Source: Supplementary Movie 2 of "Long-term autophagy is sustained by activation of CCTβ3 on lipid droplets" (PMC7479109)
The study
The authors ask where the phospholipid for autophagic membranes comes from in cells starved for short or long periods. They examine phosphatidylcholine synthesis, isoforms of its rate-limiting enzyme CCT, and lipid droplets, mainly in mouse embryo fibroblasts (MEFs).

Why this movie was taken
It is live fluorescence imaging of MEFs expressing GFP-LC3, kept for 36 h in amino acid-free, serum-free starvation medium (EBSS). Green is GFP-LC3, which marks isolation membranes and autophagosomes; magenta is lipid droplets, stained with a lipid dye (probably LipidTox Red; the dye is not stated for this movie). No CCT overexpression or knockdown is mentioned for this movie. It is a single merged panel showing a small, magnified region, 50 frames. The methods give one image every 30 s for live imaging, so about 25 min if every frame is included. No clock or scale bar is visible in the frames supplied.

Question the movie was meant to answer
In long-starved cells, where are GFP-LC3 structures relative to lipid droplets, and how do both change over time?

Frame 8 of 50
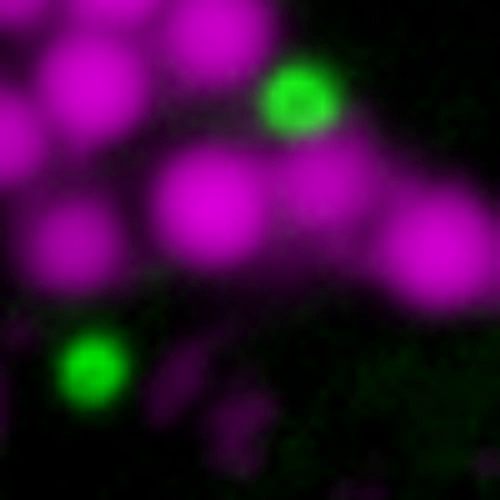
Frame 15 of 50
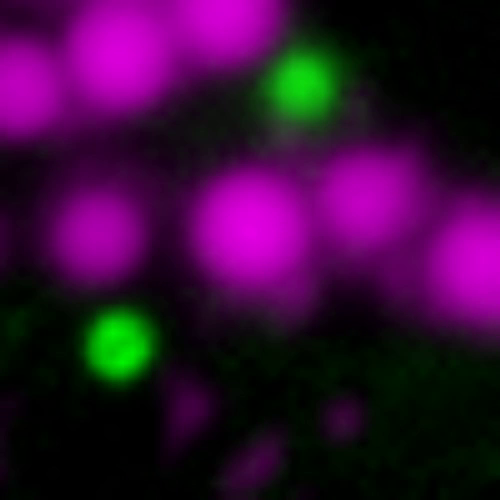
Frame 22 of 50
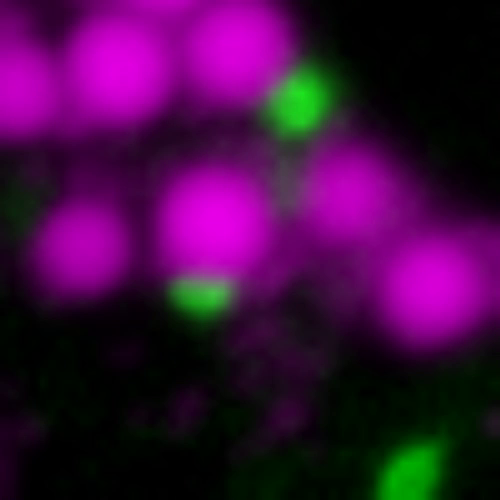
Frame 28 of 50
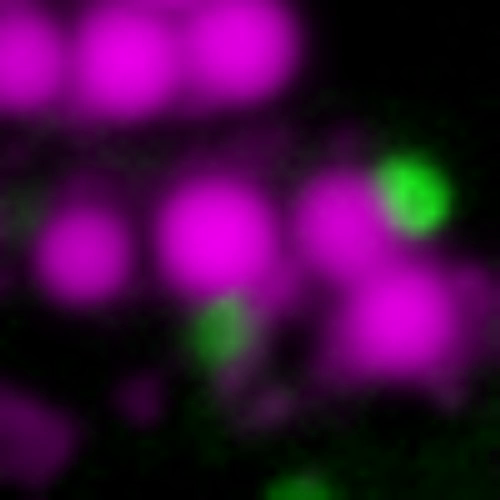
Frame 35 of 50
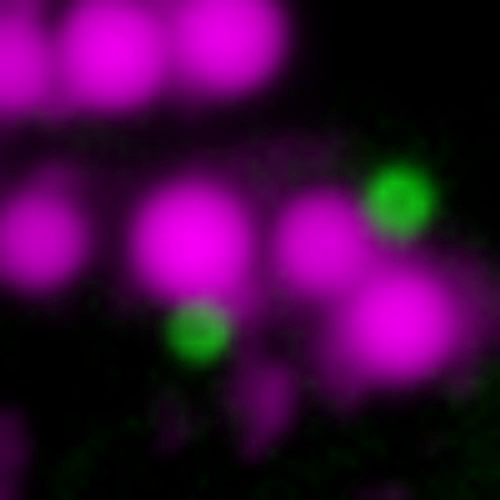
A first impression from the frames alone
A GFP-LC3 membrane grows as a cap pressed against one lipid droplet. Seen: a faint GFP-LC3 haze in frame 17 becomes a patch by frames 19-20 and a bright, flat-sided cap on the droplet surface by frame 22, holding its place on that droplet. The droplet keeps its size. Established: an isolation membrane gains LC3 as it expands, usually at ER sites, and needs phospholipid. Inference: an isolation membrane is assembling at, or very near, a droplet after long starvation, so the droplet or ER attached to it could be a local lipid or enzyme source. An existing body drifting into focus is the main alternative.

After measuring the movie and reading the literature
Self-eating membrane grows beside a fat droplet
In one long-starved cell, a small patch of autophagy-marked membrane appears at the edge of one fat droplet, grows into a cap and then a round body, and later leaves; this is one event, and the authors already show it, with arrows, in their Figure 6e.

The movie cannot show that a droplet feeds the membrane: it has one focal plane, no ER or early autophagy marker, and one complete event, so neither mechanism nor a preference for droplets can be tested.

What is seen is real. In a fibroblast starved for 36 h, a small GFP-LC3 patch appears at the lower edge of the large central droplet and enlarges. Background-corrected signal rises about six-fold from frame 18 to 25 (75 to 441), or 3.5-fold in a fixed disc that includes nearby haze. Area rises from 817 to 2291 px. The patch is flat against the droplet in frame 21 and round by frame 24; the droplet keeps its size. The round body stays until frame 37 and has moved off by frame 38. The obvious body in frame 17 is a separate object; the patch is clear from frame 18.

Is it growth or a finished body coming into focus? Growth is favoured, about 72%. The birth patch is small, whereas softening in frames 27-29 makes the body larger and dimmer. A bright neighbour that vanishes by frame 20 coexists with the patch in frames 18-19. But two results weaken the case. Back beside droplets in frames 42-46, the round body loses about 40% of its signal without enlarging, so position affects brightness. The upper green body also brightens by 36% in frames 21-25. A thin cap rotating into view is not excluded. Two other faint signals near droplets do not mature in view.

No other movie repeats this exact condition. Movie 3, with overexpressed CCTb3, shows a clearer LC3 crescent growing beside a droplet, and Movie 1 shows DFCP1 expanding beside one. Movies 4 and 5 lack a droplet channel. Droplets crowd the present field, with 28% of the area outside them within 30 px of an edge.

The event is already published. Figure 6e is stills of this movie starting at frame 17, with arrows on this patch from cap to departure. The text says isolation membranes or autophagosomes emerge from around droplets, Supplementary Fig. 6 adds Movie 3 and electron microscopy, and Fig. 7i draws the lipid-supply model. The paper also reports that droplets and autophagic membranes do not seem tightly bound. Its figure label implies about 1 min per movie frame, against 30 s in Methods, so the rise took about 7 or 3.5 min.

The first reader's observation stands, its growth reading is probable, its lipid-source inference is the authors' own model, and nothing biological is new.

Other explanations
1. A preformed body or cap drifts, or rolls round the droplet, into the focal plane. For: single plane; other bodies come and go; a bright lower-left body (760 units, frame 19) is beside the site and gone by frame 20; the later signal loss beside droplets without enlargement shows position can change brightness. Against: the lower-left body and the patch coexist in frames 18-19; the new body levels off near 400, not 760; the patch starts small rather than large and soft. A thin cap rotating into view is not excluded. About 22%.
2. LC3 gathers on an existing membrane (lysosome, LC3-coated single membrane, lipophagy site). For: LC3 is the only autophagy marker. Against: flat-to-round change and departure fit autophagosome formation; the droplet does not shrink. About 5%.
3. Display, bleed-through or splice artefact. Against: no such green patch on similarly bright droplets, no repeated frames, no clipping. About 1%.

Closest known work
Nearest: PMC7479109, the source (opened): same event, movie and interpretation. What is left as new: only an intensity, area and shape trace of one event, and the apparent disagreement over frame interval; no new biology.
PMC12674330 (opened at matching passages): ACSL3 is needed for both autophagosome and droplet formation in starvation. Related theme; the passages read report no live growth of an LC3 membrane at a droplet.
Other hits in checks were seen as titles and openings only.

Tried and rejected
- Lower-left body as a simple source of the patch: rejected, both are visible in frames 18-19 and final signals differ.
- Defocus as the cause of the dim start: disfavoured by area in frames 27-29, but the frame 42-46 dimming without enlargement keeps a position effect alive.
- Edge steepness as a focus test: uninformative, 0.040-0.061 throughout.
- The upper body as a brightness reference: imperfect, it rises 36% in frames 21-25.
- Preference for droplets: not testable with one event.
- Movies 4 and 5 as controls: no droplet channel.

